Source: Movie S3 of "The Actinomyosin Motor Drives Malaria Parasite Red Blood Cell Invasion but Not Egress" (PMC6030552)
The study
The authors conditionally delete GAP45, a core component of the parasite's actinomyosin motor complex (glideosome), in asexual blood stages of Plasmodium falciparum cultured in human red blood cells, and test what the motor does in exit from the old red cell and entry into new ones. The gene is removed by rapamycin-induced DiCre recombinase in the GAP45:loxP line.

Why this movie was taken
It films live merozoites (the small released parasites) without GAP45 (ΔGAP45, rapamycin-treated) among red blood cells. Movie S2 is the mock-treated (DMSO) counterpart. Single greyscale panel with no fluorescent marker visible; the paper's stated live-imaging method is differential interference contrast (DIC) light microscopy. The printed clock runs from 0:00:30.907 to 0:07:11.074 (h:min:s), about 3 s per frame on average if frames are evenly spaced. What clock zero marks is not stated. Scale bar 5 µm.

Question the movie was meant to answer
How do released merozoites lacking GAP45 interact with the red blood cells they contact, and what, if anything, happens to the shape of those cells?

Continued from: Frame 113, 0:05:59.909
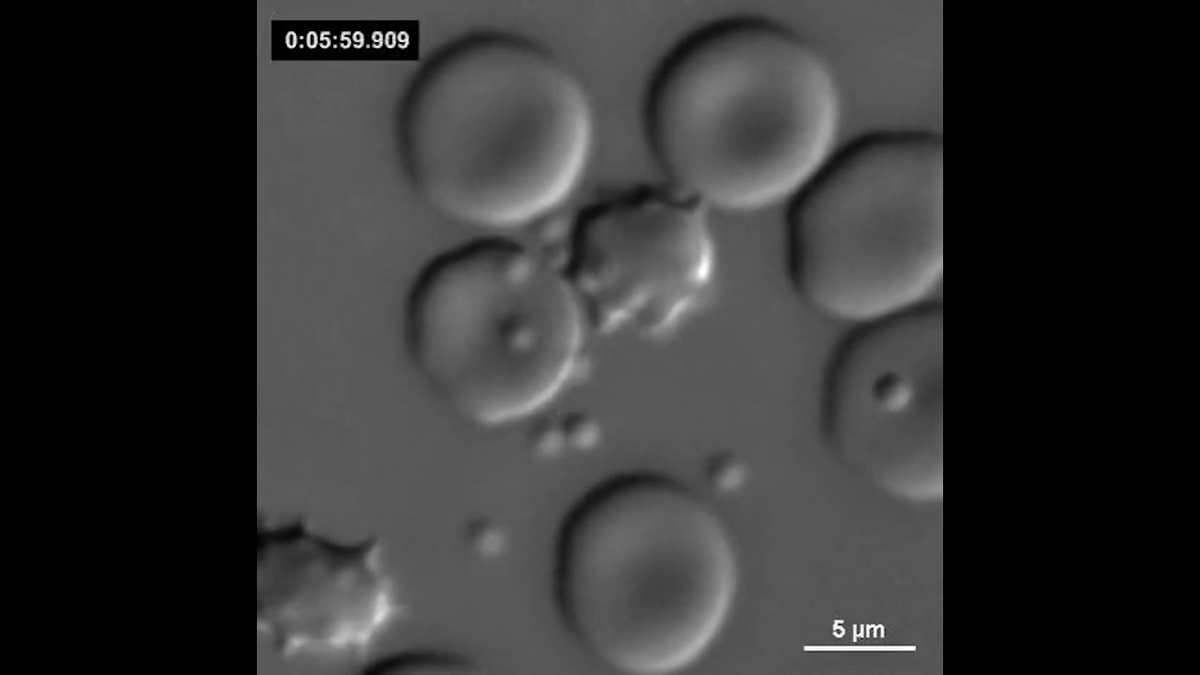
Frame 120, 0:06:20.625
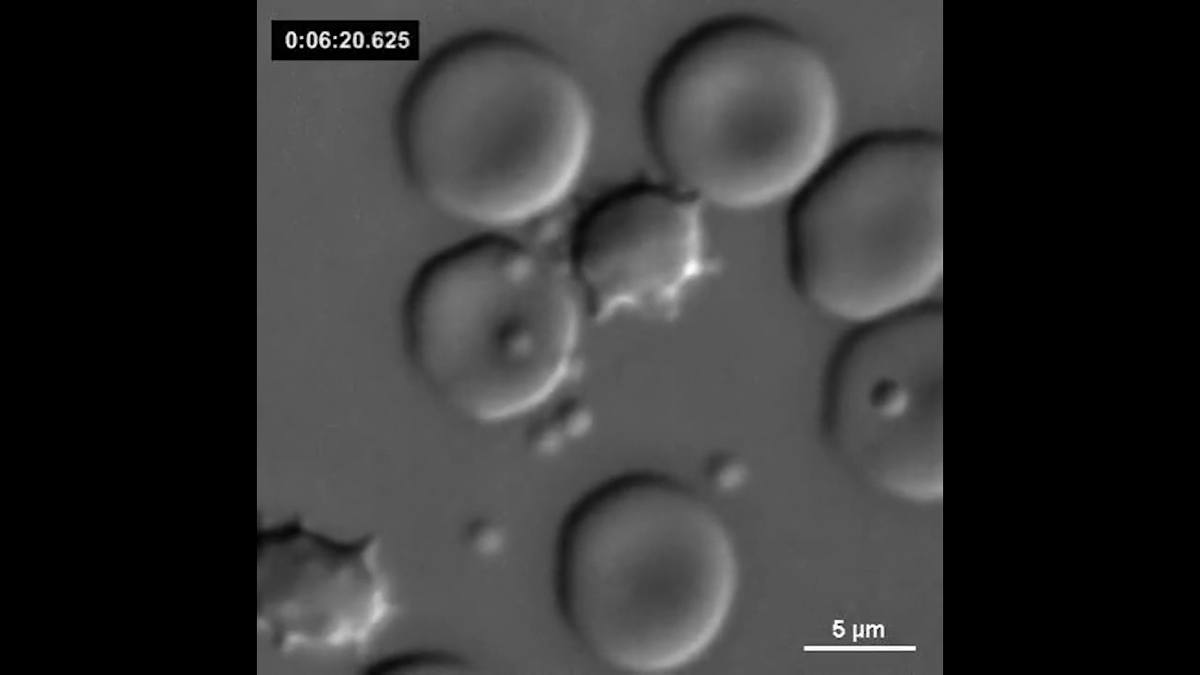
The parasitized red cell completes a step from scalloped to compact, spiky echinocyte, still without visible entry by its ΔGAP45 merozoite. Over about the first 12–15 s its body narrows by roughly 0.8 µm, to about 5 µm across, its coarse folds flatten into a smoother, domed face, and the lower and free margins form discrete spicules. The shape then changes little. That fits water loss together with skeletal remodelling that pushes excess membrane into short projections, then approaches a new stable shape. The projection touching the upper neighbour persists, so that contact probably anchors it.

The merozoite can no longer be picked out. The doming surface may have carried it out of focus or toward the rim, or it may have detached; no constriction or internal vacuole indicates invasion, but its fate is unresolved.

The two cells with fixed spots remain uncrenated, so the response stays confined to one host. Two merozoites outside the formerly elongated cell repeatedly separate and come together without settling inward, consistent with loose tethering and thermal motion.

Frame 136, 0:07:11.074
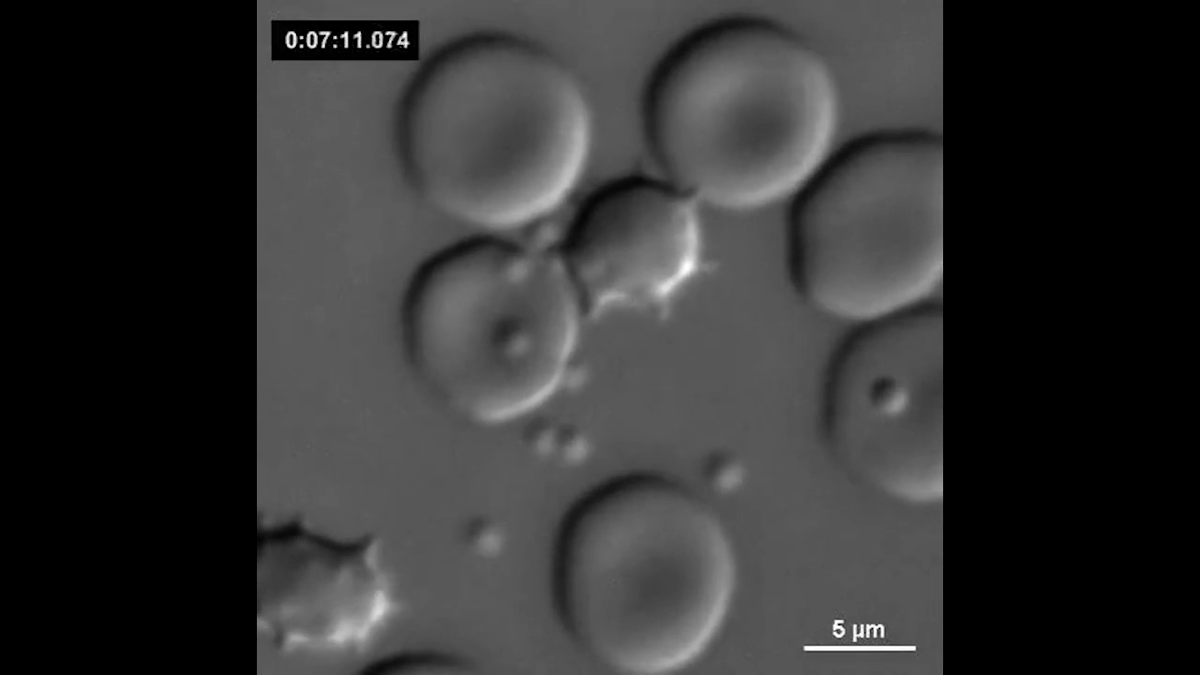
The crenated red cell is being remodelled slowly toward a rounder sphero-echinocyte, not recovering, and still shows no visible ΔGAP45 entry. Over about 50 s its free margin evens out and several spicules become finer or shorter, while its width stays near 5 µm, so surface remodelling continues after the visible shrinkage has stopped. The long-crenated cell keeps its relief, so focus is an unlikely cause. The cell also shifts about a third of a micrometre toward the formerly elongated cell, and a projection appears to meet it beside the wedged merozoites, perhaps adhering. A faint bump on its lower face could be a spicule or the lost merozoite, whose fate stays unresolved.

Both fixed-spot cells remain uncrenated after more than five minutes of contact, while the tethered pair outside one of them wobbles and ends about 1 µm farther away. Together, this suggests that attachment and a host shape response can proceed without GAP45, while deep host deformation and entry probably need its motor; one movie cannot settle how often each happens.

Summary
After release, merozoites normally adhere to a red cell, reorient, secrete rhoptry contents, form a tight junction and drive themselves in with the GAP45-anchored motor. Here a ΔGAP45 cluster lies exposed at 0:30 and loosens by 1:05. Drift, Brownian motion and a probable flow pulse near 1:41 can explain the dispersal, and the motorless residual body later travels about 13 µm. Early "dents" in red cells came and went; most have the relief of free merozoites and were probably parasites passing over or under.

One merozoite held its place on the nearest cell from about 0:51, and others settled on two further cells by about 1:50. These contacts lasted minutes, at a different height from parasites on the glass, so they were probably bound to the red cells by surface ligands. None visibly entered. The nearest cell, faceted from the start, grew more angular from about 4:40 and developed scallops after about 5:13. It shrank from about 7 to 5 µm across by 6:20 and was rounder, still spiky, at 7:11. Calcium entry, water loss and skeletal remodelling would explain this. The other parasite-bearing cells stayed uncrenated.

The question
Largely answered for these cells. Merozoites treated to lose GAP45 make contact and stay attached for minutes, as the spots at 1:41, 4:02 and 7:11 show, yet I saw no entry and no convincing wrapping or deep indentation at the attached parasites. One contacted cell still undergoes echinocytosis (faceted but unspiked at 4:02, scalloped at 5:41, spiky at 6:20), so that host response probably does not require the motor. In the control, Movie S2, a red cell folds deeply across its face at about 0:09–0:12 of its clock and crenates at about 2:30–2:45; no such fold appears here. In other work, parasites wholly lacking myosin A attached without deforming or entering red cells, and echinocytosis survives disruption of the motor (PMC7644091).

The movie does not prove that the merozoite triggered the crenation, and that parasite's fate was lost in the folds after about 6:00. Tight junctions, secretion and gene loss in these individuals are not visible. One film of each kind cannot give rates, so attributing failed entry to GAP45 loss needs counts.

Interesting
1. Only one parasite-bearing cell crenated, more than four minutes after its contact probably began, against little over two minutes from deep folding to crenation in the control. Secretion may be rare or late without the motor, or red cells may differ in sensitivity. The cause is uncertain with one responder; in the control, too, a merozoite sat on a neighbouring cell for about two minutes without crenating it. Test: image red cell calcium with Fluo-4 and a rhoptry marker, with or without AMA1–RON2 blockade or calcium chelation.

2. Crenation did not spread simply from the parasite. The lower margin hollowed first, by about 5:13, but a projection stood beside the upper neighbour within about 8 s, and the rest of the upper margin turned jagged only near 5:57. Existing corners and neighbour contacts may set where spicules start. Confidence is low to moderate. Test: map onset against contact site in isolated cells, with fast calcium imaging.

3. Merozoites crept about 1 µm on the formerly elongated cell, and a pair outside its rim wobbled for minutes. Elastic tethers and slipping adhesion seem likelier than residual motility; confidence is moderate. Test: track displacements with and without cytochalasin D, heparin or controlled flow, and measure detachment force with optical tweezers.

